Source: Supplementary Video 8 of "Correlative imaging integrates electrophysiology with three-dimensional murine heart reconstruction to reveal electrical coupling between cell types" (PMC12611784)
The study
The authors record electrical activity on the surface of isolated, perfused mouse hearts, then clear and image the same hearts in 3D by light-sheet microscopy, to relate conduction to fibrosis. They compare desmoglein-2 mutant mice (Dsg2 mut/mut, "DSG2", a model of arrhythmogenic cardiomyopathy) with control littermates.

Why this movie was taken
It is part of a test in which extra electrical stimuli are given at the right ventricular outflow tract during sinus rhythm, at varying delays after sinus beats. It shows one DSG2 heart, single panel, stained with a voltage-sensitive dye (di-4-ANBDQPQ), with contraction blocked by blebbistatin. Green is resting membrane potential, red is depolarized. The grey line outlines the heart; white lines outline compact fibrosis (dense collagen patches) from the 3D reconstruction, overlaid on the recording and not part of the voltage signal. Recorded at 1,000 frames per second (1 ms per recorded frame); movie frames appear to be repeated. No clock or scale bar in the frames shown.

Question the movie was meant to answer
How does electrical activation spread across the heart after sinus and stimulated beats, and does its path or timing relate to the outlined fibrosis?

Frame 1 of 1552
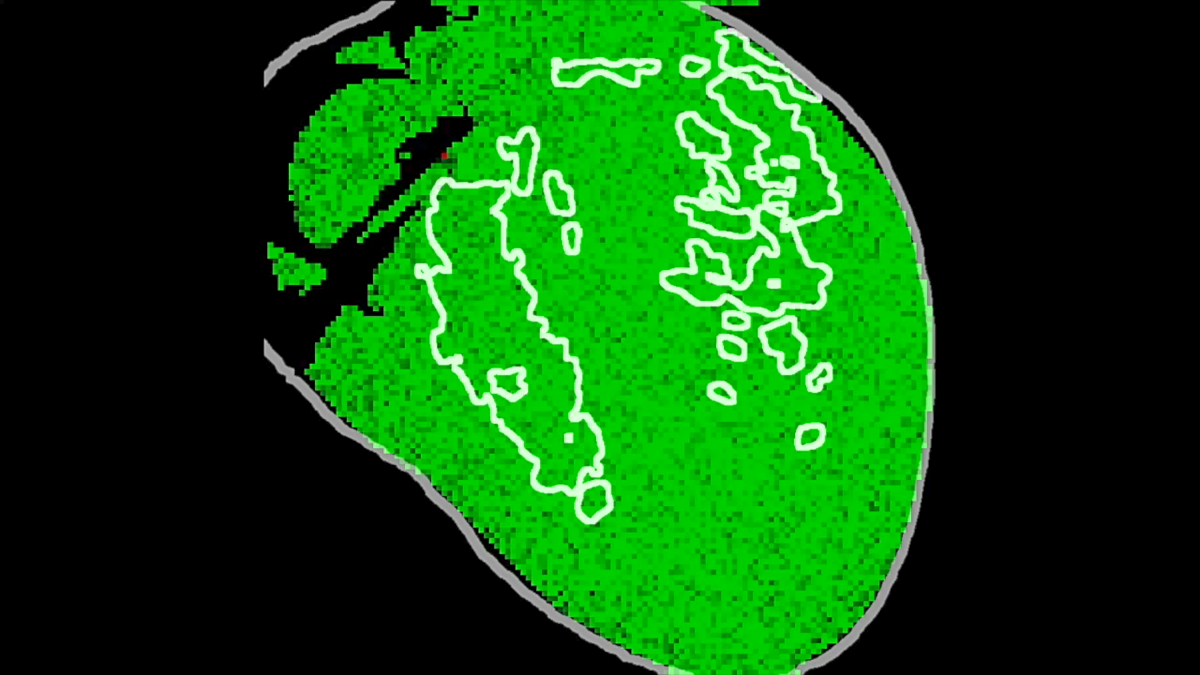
This ventricular muscle is at rest, between beats. Across almost the whole mapped surface, di-4-ANBDQPQ reports resting membrane potential, inside the fibrosis outlines as well as outside them. One depolarized pixel at the tissue edge near the base is too isolated to call a wavefront and is probably noise.

In a normal mouse heart, each sinus beat passes through the AV node and the His-Purkinje network, which excites the ventricular walls from the inside at several sites almost together. The surface then activates within several milliseconds. Sodium current drives each myocyte's upstroke, gap junctions pass it to the next cell, and potassium currents restore rest. Desmoglein-2 holds myocytes together at the intercalated discs, where gap junctions and sodium channels also cluster. Its mutation can therefore cost cells through injury, with collagen replacing them, and may also weaken coupling between survivors.

This heart carries a long compact scar on one side of the ventricles and a broken cluster on the other, with muscle between them. Stimuli at the right ventricular outflow tract will enter through working muscle, so spread should depend more on cell-to-cell conduction and on how far cells have recovered from the preceding sinus beat. Blebbistatin blocks contraction, so signal changes should mainly report voltage.

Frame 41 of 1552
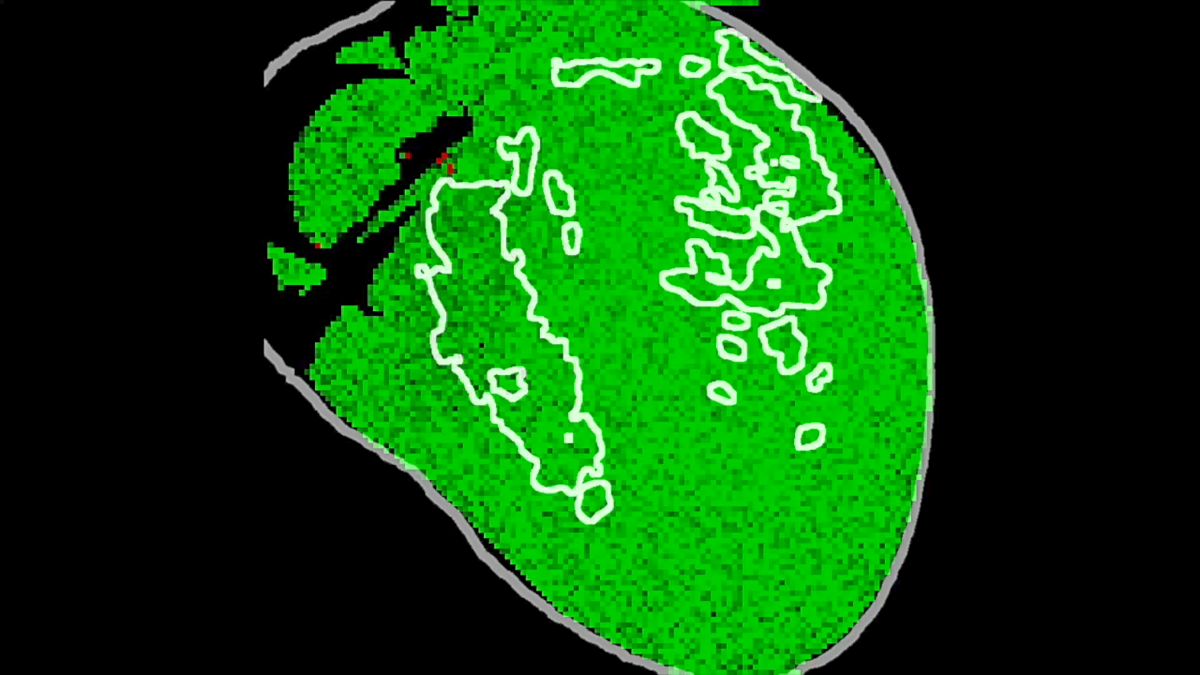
The resting phase is probably ending, with myocytes in one region starting to depolarize while the rest of the ventricle stays at rest. The dye reports a shift away from resting potential inside and beside the upper part of the long scar. This shift is faint at first and clear only in the latest frame, and it extends weakly toward the neighbouring ventricular edge. The broken scar cluster and the muscle between the scars have barely changed.

A change inside a collagen outline suggests that excitable myocytes survive there, either among the collagen or in layers above or below it. Each pixel averages cells across depth and width, so a weak, patchy shift could mean that few cells have fired, that deeper layers are firing first, or that the upstroke has only begun.

The depolarized pixels at the basal edge recur and now form a small cluster, so calling them noise was too firm, though edge signal is unreliable. Whether this is a sinus or stimulated beat is not yet clear.

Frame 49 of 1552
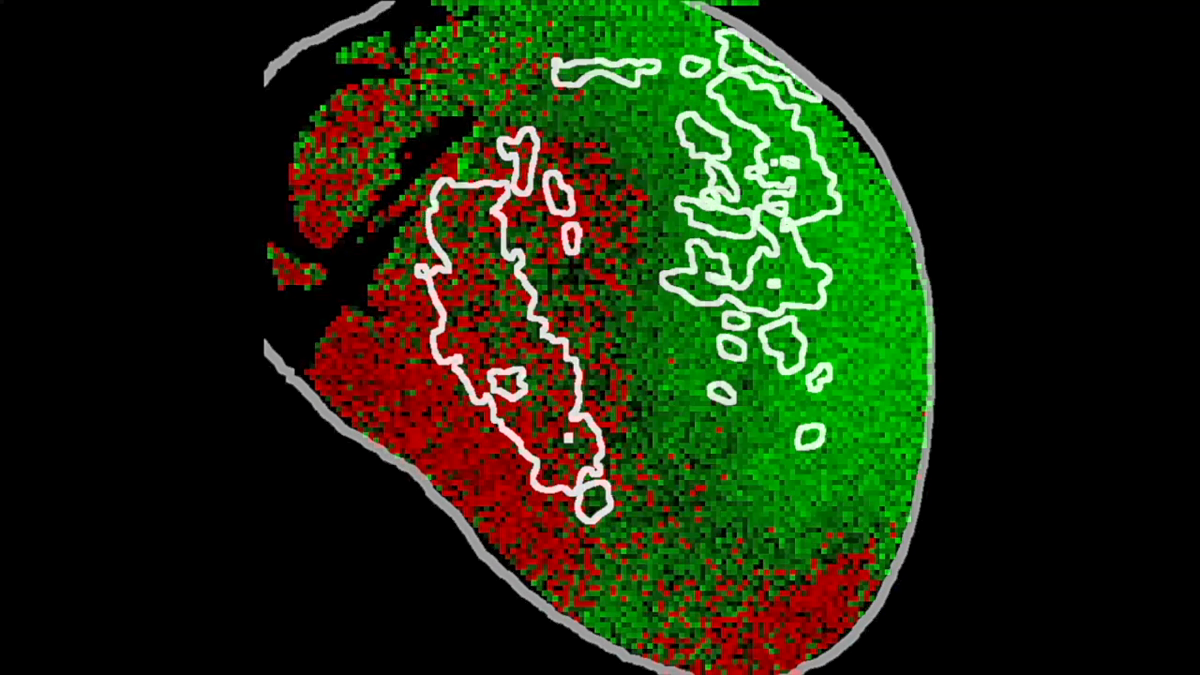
The ventricles are now firing, and the pattern looks more like a conducted sinus beat than a stimulated one. Myocytes between the long scar and the nearby ventricular edge reach strong depolarization first, then those along that edge and toward the apex. A second group then fires at the apex, with less depolarized muscle between the two. Separate sites like these probably mark Purkinje-driven breakthrough, although a wave through deeper muscle could also surface twice.

Depolarization also enters the long scar outline and reaches muscle on its far side, so this scar does not block activation. Signal inside the outline is patchier than in the lateral muscle, but it is similarly patchy beyond it, so collagen alone need not explain this. The broken cluster is still mostly near rest, probably because the wave is only now arriving.

Tissue across the basal gap depolarizes too; if it is atrial, this timing fits a sinus beat poorly, unless scattered ventricular light contributes.

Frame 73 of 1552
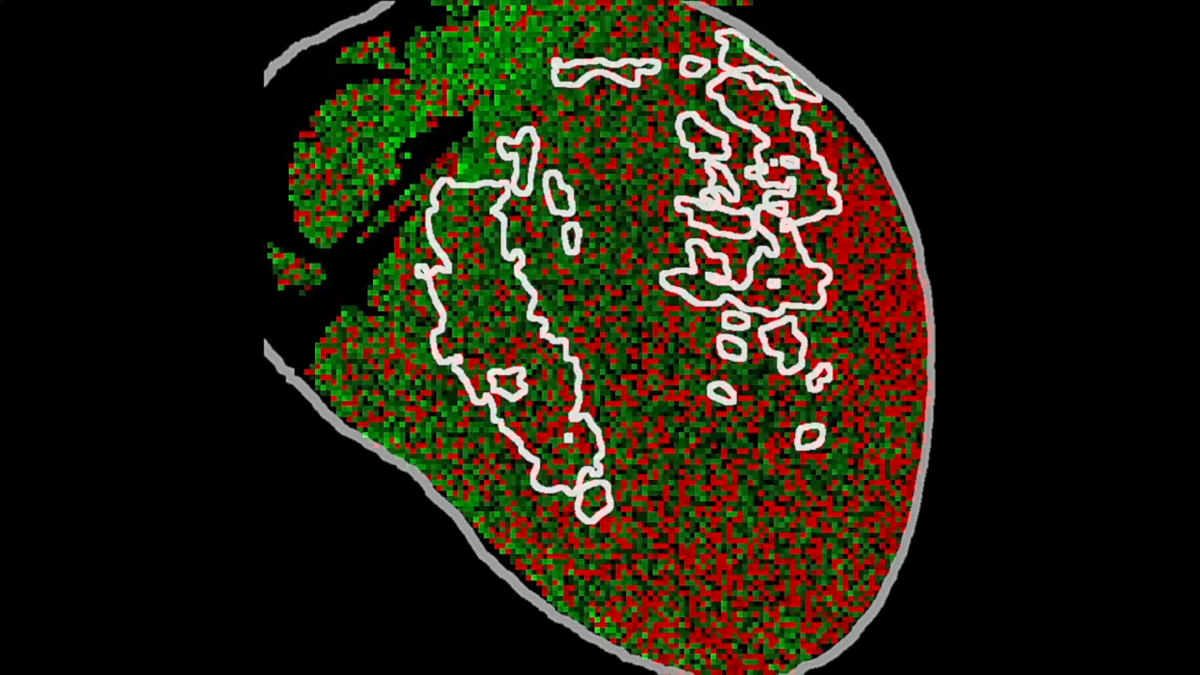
The ventricles finish activating and then begin to repolarize, with an order that only partly repeats activation. The wave from beyond the long scar merges with the apical one, and together they sweep through the broken cluster. The last muscle at rest is a pocket between that cluster and the adjacent ventricular edge. Scar may delay this pocket, but it is also far from both early sites, so distance could explain it. Both scar regions depolarize almost uniformly at the peak, which suggests that the earlier patchiness in the long scar was a slower-rising signal rather than lost excitability.

After a brief spell with nearly all the ventricular surface depolarized, the first-activated side drifts back toward rest as potassium currents presumably outweigh inward current. The late pocket stays most depolarized, but the apex, which fired early, comes next, so its action potentials may last longer. Recovery shows no obvious hold-up at the scar outlines. An early extra stimulus would therefore meet unevenly recovered muscle.

Tissue across the basal gap rises and falls with nearby ventricle, favouring scattered ventricular light over atrial firing.

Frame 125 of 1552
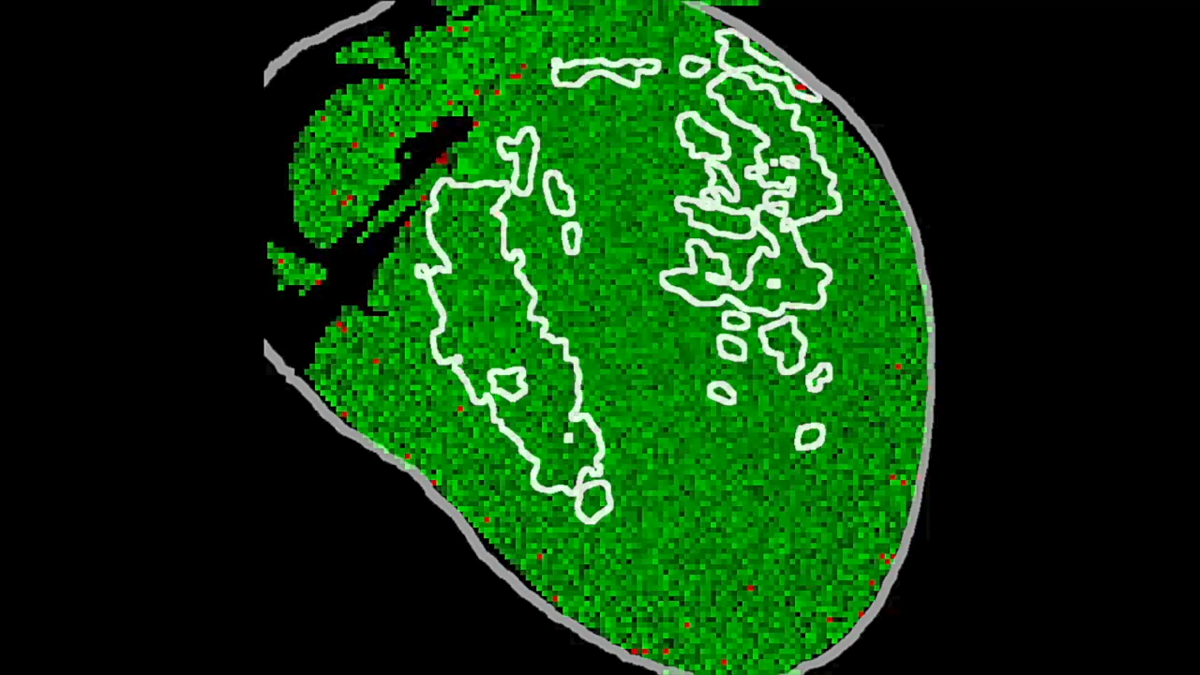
The ventricles repolarize most of the way toward rest, quickly at first and then along a slower tail. Most strongly depolarized signal disappears early, after which di-4-ANBDQPQ reports a gradual approach to resting potential, with about four-fifths of the change reversed by now. Mouse ventricular myocytes typically recover this way: large transient and slowly inactivating potassium currents drive the early fall, then weaker currents, including the inward rectifier, finish it.

The late-firing pocket loses its lead, and the last scattered depolarized pixels lie mainly at the apex and along the ventricular edges, including part of the first-activated side. The final tail therefore follows activation order only loosely, though edge signal is noisy. Muscle within both scar outlines recovers with its neighbours, so any effect of collagen on recovery is too small to see here.

The basal-edge cluster persists while adjacent ventricle recovers, which favours an edge artefact. With sodium channels probably largely available again, the muscle should soon be able to conduct another beat.

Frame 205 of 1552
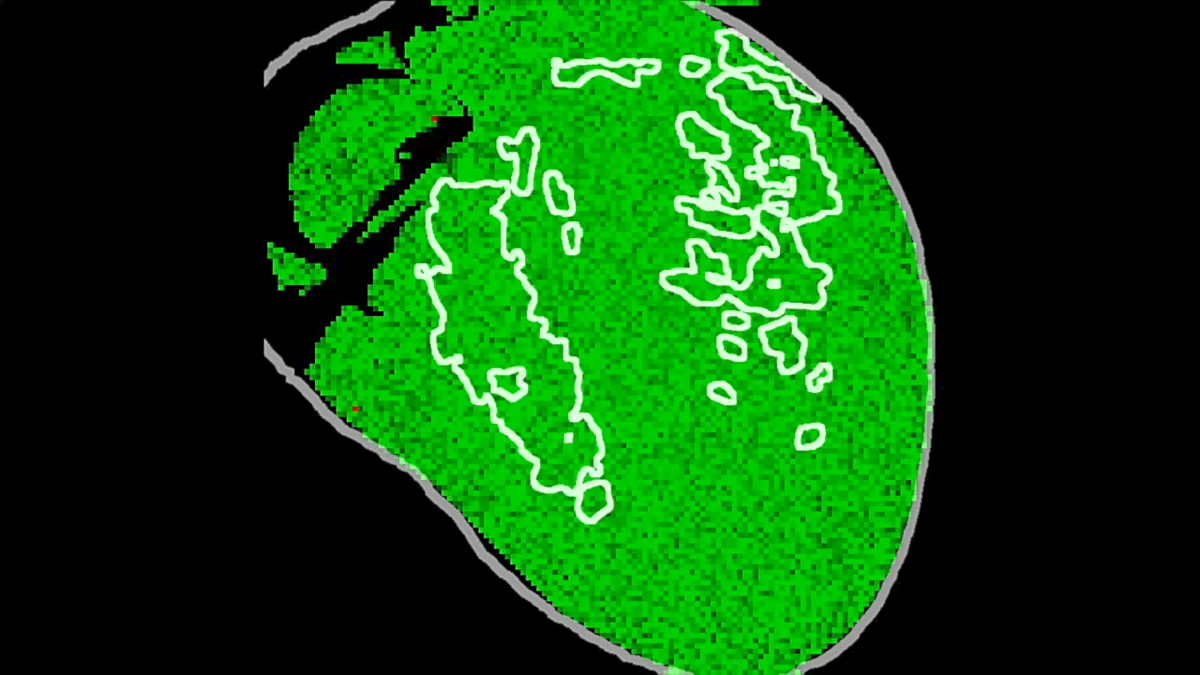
The ventricular myocytes are still finishing repolarization. The di-4-ANBDQPQ signal keeps moving toward resting potential across nearly the whole surface, without a new wavefront. The muscle around the broken cluster and toward the apex lags slightly behind the first-activated side, then largely catches up, so the tail does carry some trace of activation order.

A slow late phase is known in mouse ventricle, where sodium-calcium exchange carries inward current while it clears calcium, opposing the potassium currents. That probably contributes here, although slow baseline drift could look similar. No step in recovery follows either scar outline.

The basal-edge pixels nearly disappear as well, which fits weak signal hovering near the display threshold better than a fixed artefact. Tissue across the basal gap shows no new depolarization, so there is no sign yet of the next beat. Most myocytes are probably excitable again.

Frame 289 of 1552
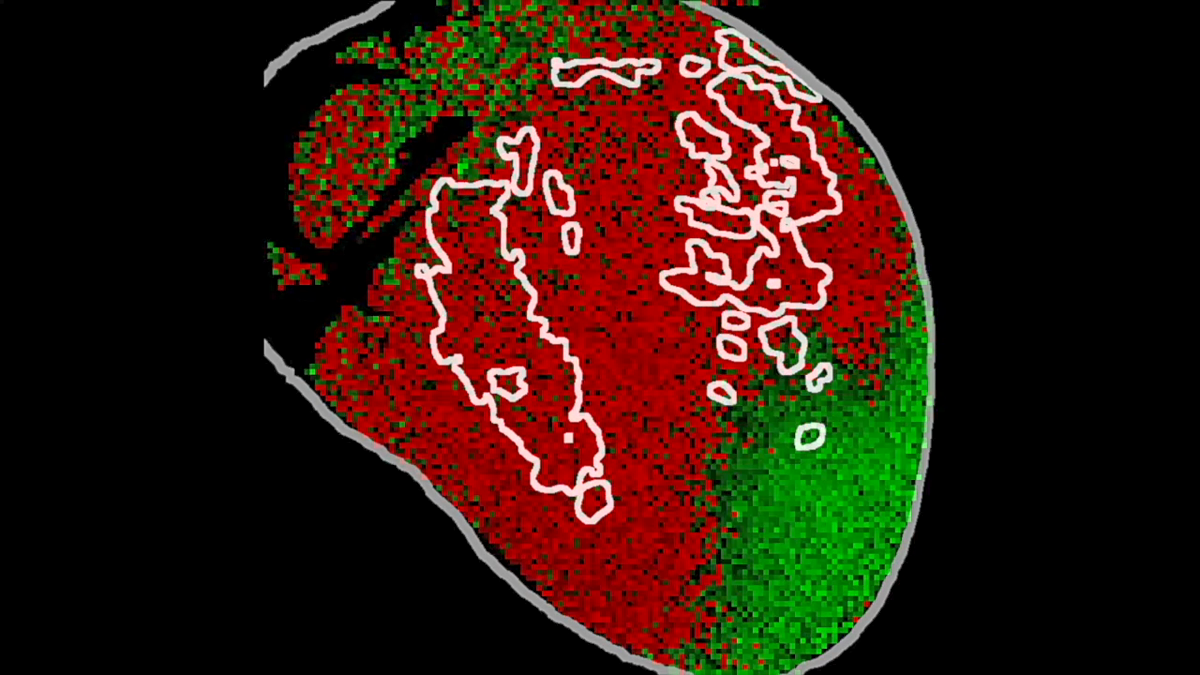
A new beat sweeps the ventricles along a different path, probably a stimulated beat from the right ventricular outflow tract. After the myocytes settle further into rest, basal muscle above and between the scars fires, as does a second area at the basal edge beside the long scar. The wave then runs toward the apex, leaving only apical muscle beyond the broken cluster at rest. The earlier beat reached the apex early, so direct myocyte-to-myocyte spread probably dominates here. The second basal area could be a deeper wave surfacing or Purkinje activation, so fusion with a sinus beat remains possible.

Depolarization enters the long scar from its upper end and basal side, then fills both scar regions without visible block. The remaining resting muscle lies downstream of the broken cluster, but also far from the basal start, so distance could explain its delay. Tissue across the basal gap again follows nearby ventricle, still consistent with scattered light.

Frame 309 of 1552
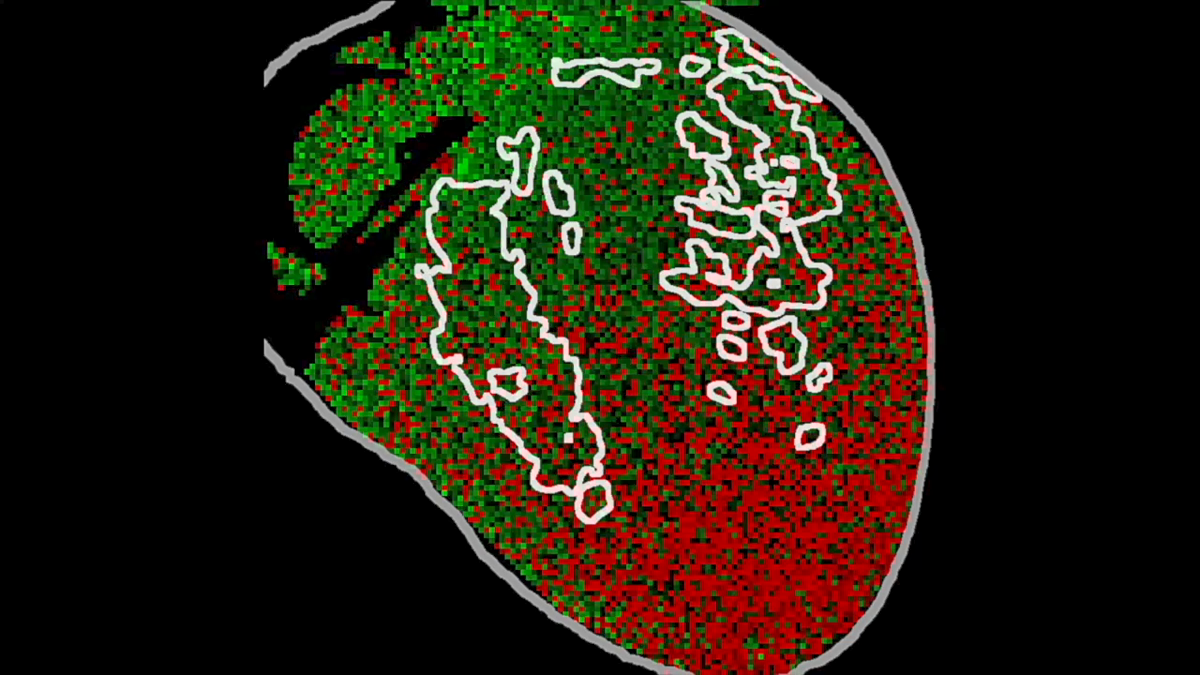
The ventricles finish this beat, and repolarization then runs from base to apex along much the same path. The last resting muscle fires as the wave closes in from the basal side and from beside the apex, cornering a shrinking pocket against the ventricular edge. The small isolated scar patch in its path fires with its neighbours, so no local delay is visible there.

Basal muscle and the edge beside the long scar recover first, while the late-firing apical region stays depolarized. In the earlier beat this late recovery lay beside the broken cluster, so the pattern moved with the activation path. That suggests firing time outweighs fixed regional differences in action potential duration, though a longer action potential at the apex could add to the lag. Potassium currents probably drive the decline everywhere, and recovery crosses both scar outlines without a step. Meanwhile, basal muscle would probably become excitable before the apex, leaving a gradient for any early extra stimulus.

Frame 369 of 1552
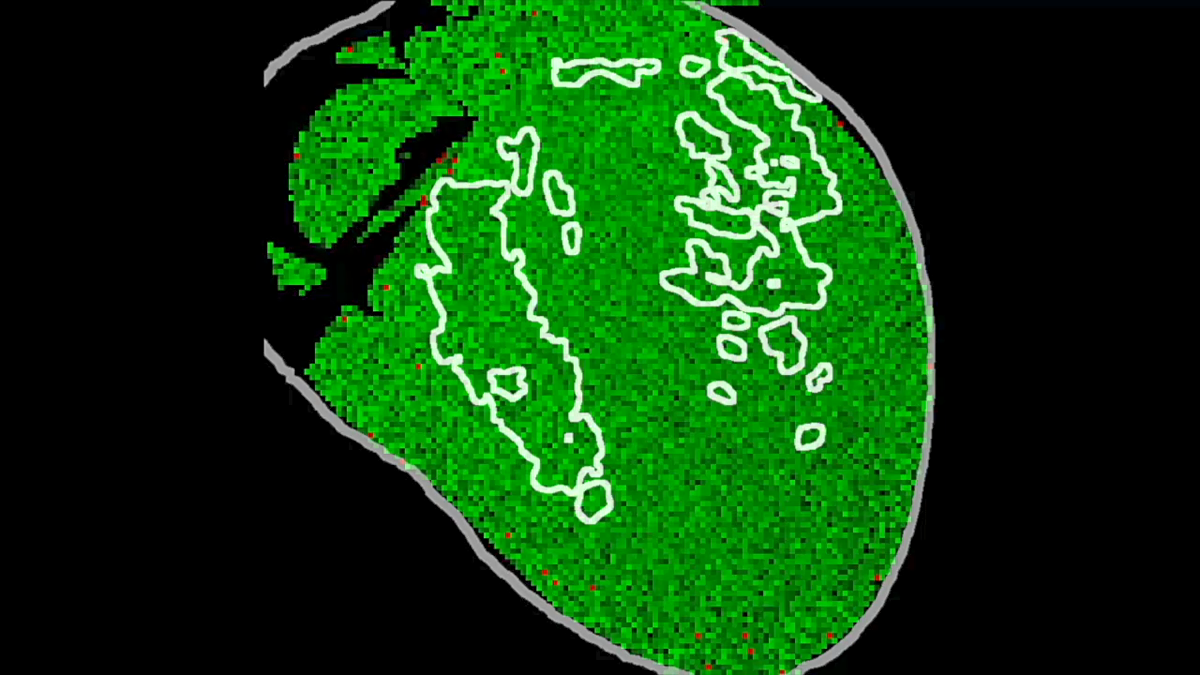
The ventricles recover most of the way from this beat, and the base-to-apex gradient narrows without starting another wave. Apical myocytes lose most of their strong depolarization early, leaving scattered signal at the apex and along the nearby edge, and di-4-ANBDQPQ then reports a slower approach to rest everywhere. The same fast-then-slow course followed the earlier beat, so the altered path has probably not changed how these cells repolarize.

The apex remains slightly less recovered, as its late firing would predict. Yet the last scattered signal lay partly at the apex after the earlier beat too, when the apex fired early, so a regional or edge-related contribution remains possible. In healthy mouse hearts the left ventricular action potential is longer than the right (PMC7953022), so the chamber in view could matter as well.

Muscle inside both scar outlines recovers with its surroundings, with no lingering depolarized island that might re-excite neighbours. Most of the ventricle is probably excitable again.

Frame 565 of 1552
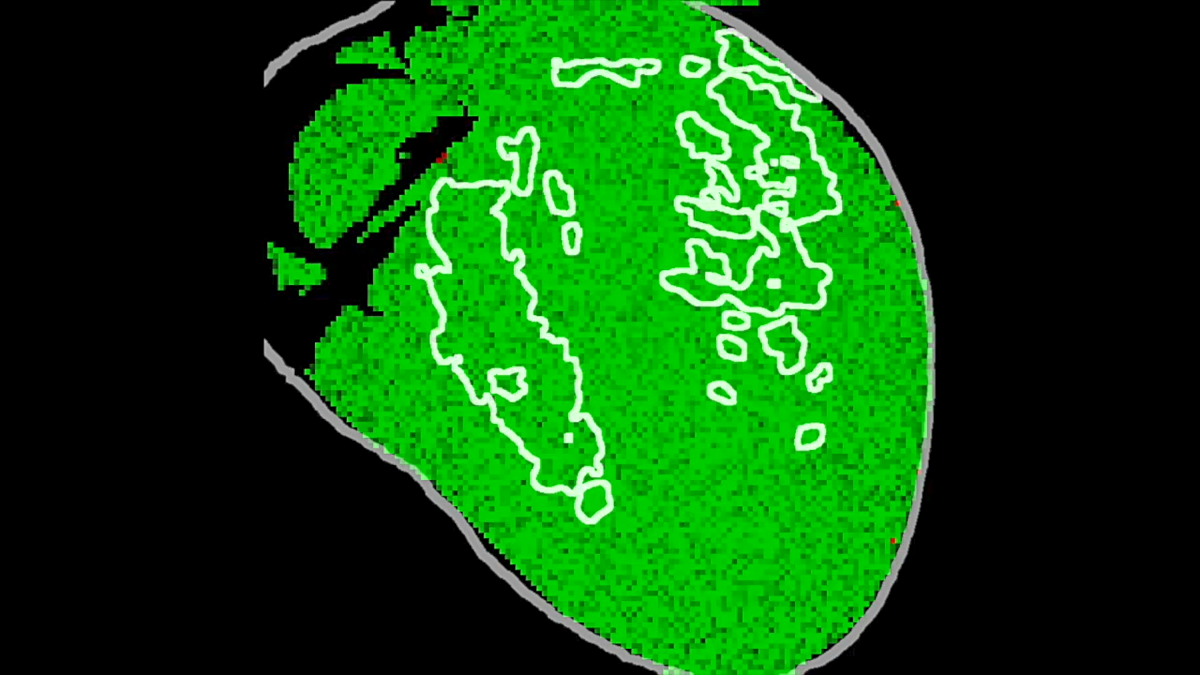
The ventricular myocytes finish their slow return to rest and then wait, with no new beat. The di-4-ANBDQPQ signal keeps moving toward resting potential early in this interval before levelling off. The apex lags at first, then matches the base, so its delay is temporary and fits its late firing. Muscle inside both scar outlines settles with its neighbours, and no afterdepolarization or triggered wave is visible.

This quiet spell now outlasts the gap between the two beats. That supports the second beat being premature, hence probably stimulated. The pause could arise if its wave left the AV node refractory to the next sinus impulse, or travelled back and reset the sinus node, though neither can be seen here. By now most sodium channels should be available again, so the next beat should meet evenly excitable muscle.

